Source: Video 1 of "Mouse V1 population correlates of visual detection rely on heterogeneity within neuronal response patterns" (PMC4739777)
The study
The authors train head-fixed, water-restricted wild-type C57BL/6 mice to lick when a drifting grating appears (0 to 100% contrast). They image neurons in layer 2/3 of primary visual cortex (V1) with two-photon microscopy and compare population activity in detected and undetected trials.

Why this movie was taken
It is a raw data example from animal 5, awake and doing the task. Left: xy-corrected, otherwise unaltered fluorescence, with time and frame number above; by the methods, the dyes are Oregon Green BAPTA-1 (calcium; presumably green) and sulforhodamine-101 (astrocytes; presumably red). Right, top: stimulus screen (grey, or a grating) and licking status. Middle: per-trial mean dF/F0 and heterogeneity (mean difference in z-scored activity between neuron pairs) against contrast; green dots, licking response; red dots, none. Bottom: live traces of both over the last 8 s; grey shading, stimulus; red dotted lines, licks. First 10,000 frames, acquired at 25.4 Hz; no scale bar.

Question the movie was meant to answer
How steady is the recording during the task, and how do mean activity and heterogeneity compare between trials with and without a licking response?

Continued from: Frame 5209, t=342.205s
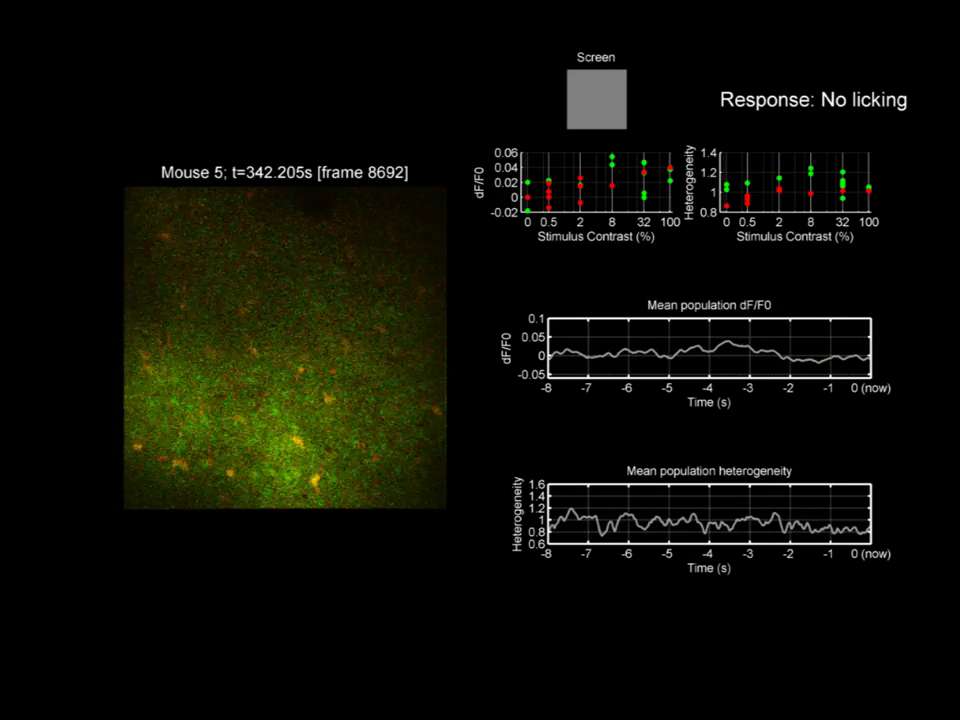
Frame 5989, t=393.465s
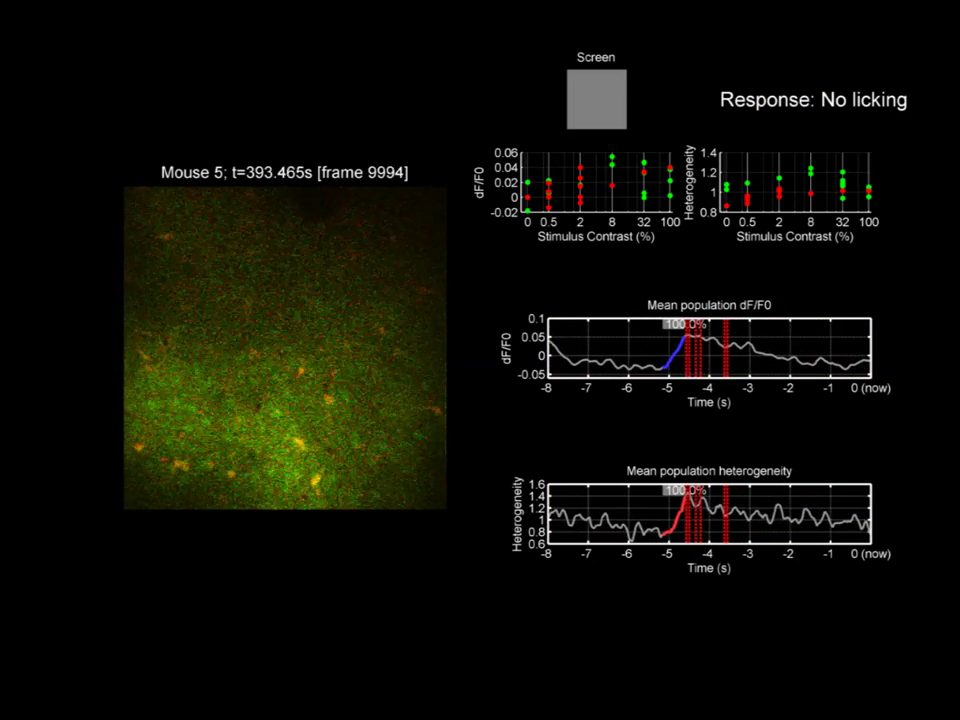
V1 gives a strong 100% response in its last trial, and the mouse licks about 0.6 seconds after grating onset. Mean dF/F0 rises from -0.03 to 0.055 and heterogeneity from about 0.75 to 1.5, both before or at the first lick. A round, neuron-like cell brightens just after the lick and then fades. Calcium drains to baseline over about three seconds. The trial averages only about 0.003 and 0.96, below the 100% miss in both measures, because the early lick cuts the average off during the climb.

A second 0.5% hit removes the clean split at that contrast. The mouse licks 1.8 seconds after onset, when heterogeneity has crept from 0.85 to only 1.1, and the averages (about 0.006 and 0.95) lie among the misses. Both measures surge, to 0.07 and 1.4, mainly after that first lick, so reward, arousal or licking-related input probably drives most of this rise.

All five 2% misses stay below the hit in heterogeneity, while their means straddle it. One has a high mean (about 0.04) because a lick-free surge to 0.07 and 1.4 had begun about a second before its grating and was still draining; its mean is not a clean visual response. The last 2% miss rises to 0.05, with heterogeneity only 1.1, two seconds into its grating.

Before the final trial, brief licks on grey each precede a surge (up to 0.05 and 1.3). Astrocytes keep their lateral positions to the end. Heterogeneity tracks responding better than mean activity, but imperfectly.

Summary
V1 layer 2/3 neurons combine visual drive with internal signals, and spiking raises Oregon Green BAPTA-1 fluorescence. On grey (0–8 s), ongoing activity keeps mean dF/F0 near zero and heterogeneity around 0.7–1.1. At about 8–10 s, a 2% grating lifts both measures before the mouse licks, and a few neuron-like cells brighten among unchanged neighbours. The mouse licks in all of the first eight trials (to about 100 s), but twice at 0%, within 0.1 s of trial onset, so some responses are chance.

After that it licks in 7 of 20 trials. Faint gratings then barely change activity. Strong gratings usually recruit the population, but the order varies: heterogeneity leads in the first trial, the mean leads in some 32% and 100% trials, and both rise together at 285 s. The 100% and 32% misses (about 172–190 s) drive strong activity and are followed by licks 0.3–0.7 s after the grating ends. Surges also occur on grey, some without licking. After the 0.5% hit at 345 s, most of the surge follows the first lick.

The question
Partly answered. The recording is steady for most of the session: the astrocyte pattern stays in place and overall fluorescence does not bleach away. The clearest sampled exception is a brief jolt of about 1% of the field width at the first 0% lick (34 s). The fine pattern drifts slowly from its opening appearance, so small depth changes are possible.

Over 15 licking and 13 non-licking trials, heterogeneity is the better correlate: a licking trial exceeds a non-licking one about 86% of the time in heterogeneity, against 64% for the mean. This uses the first 0.9 s of each missed grating, which the plotted misses match and which is close to the average licking latency. With the full three seconds the gap shrinks (75% against 70%). Heterogeneity separates outcomes cleanly at 2% and 8%, but with one hit or one miss respectively. At 0.5%, one of two hits lies among the misses; at 32% and 100%, fast licks cut averages short and give low values. The 0% hits average only about 0.1 s and say little.

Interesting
1. One neuron-like cell flares with vertical bars in five of six such trials, from 2% to 32%, including the 8% miss at 240 s, where it responds at least as strongly as in the hit at 227 s. Tuned neurons can thus fire without a report; the failure may lie in timing or downstream. Low confidence, from one cell, which also flares once on grey. Test: compare all tuned cells' latency and strength between hits and misses.

2. Surges on grey without marked licks (just before 206 and 285 s, and at 355 s) reach stimulus-like values, and the last two spill towards or into the next grating. They could be spontaneous reactivation of ensembles, arousal or movement; the astrocyte pattern is as stable as at baseline in the first two. The surges are clear; their cause is not. Test: compare which cells participate with grating responses, alongside face video and pupil.

3. Licking bouts on grey, away from hits, fall from roughly eight to two per minute after about 110 s, as misses begin, and three of nine gratings at 8% or above are then missed, against none of four before. Declining thirst or engagement could explain both; mice in other tasks move between minutes-long performance states (PMC11016285). Moderate confidence in the shift, low in the cause. Test: balance contrast over time and vary water restriction.

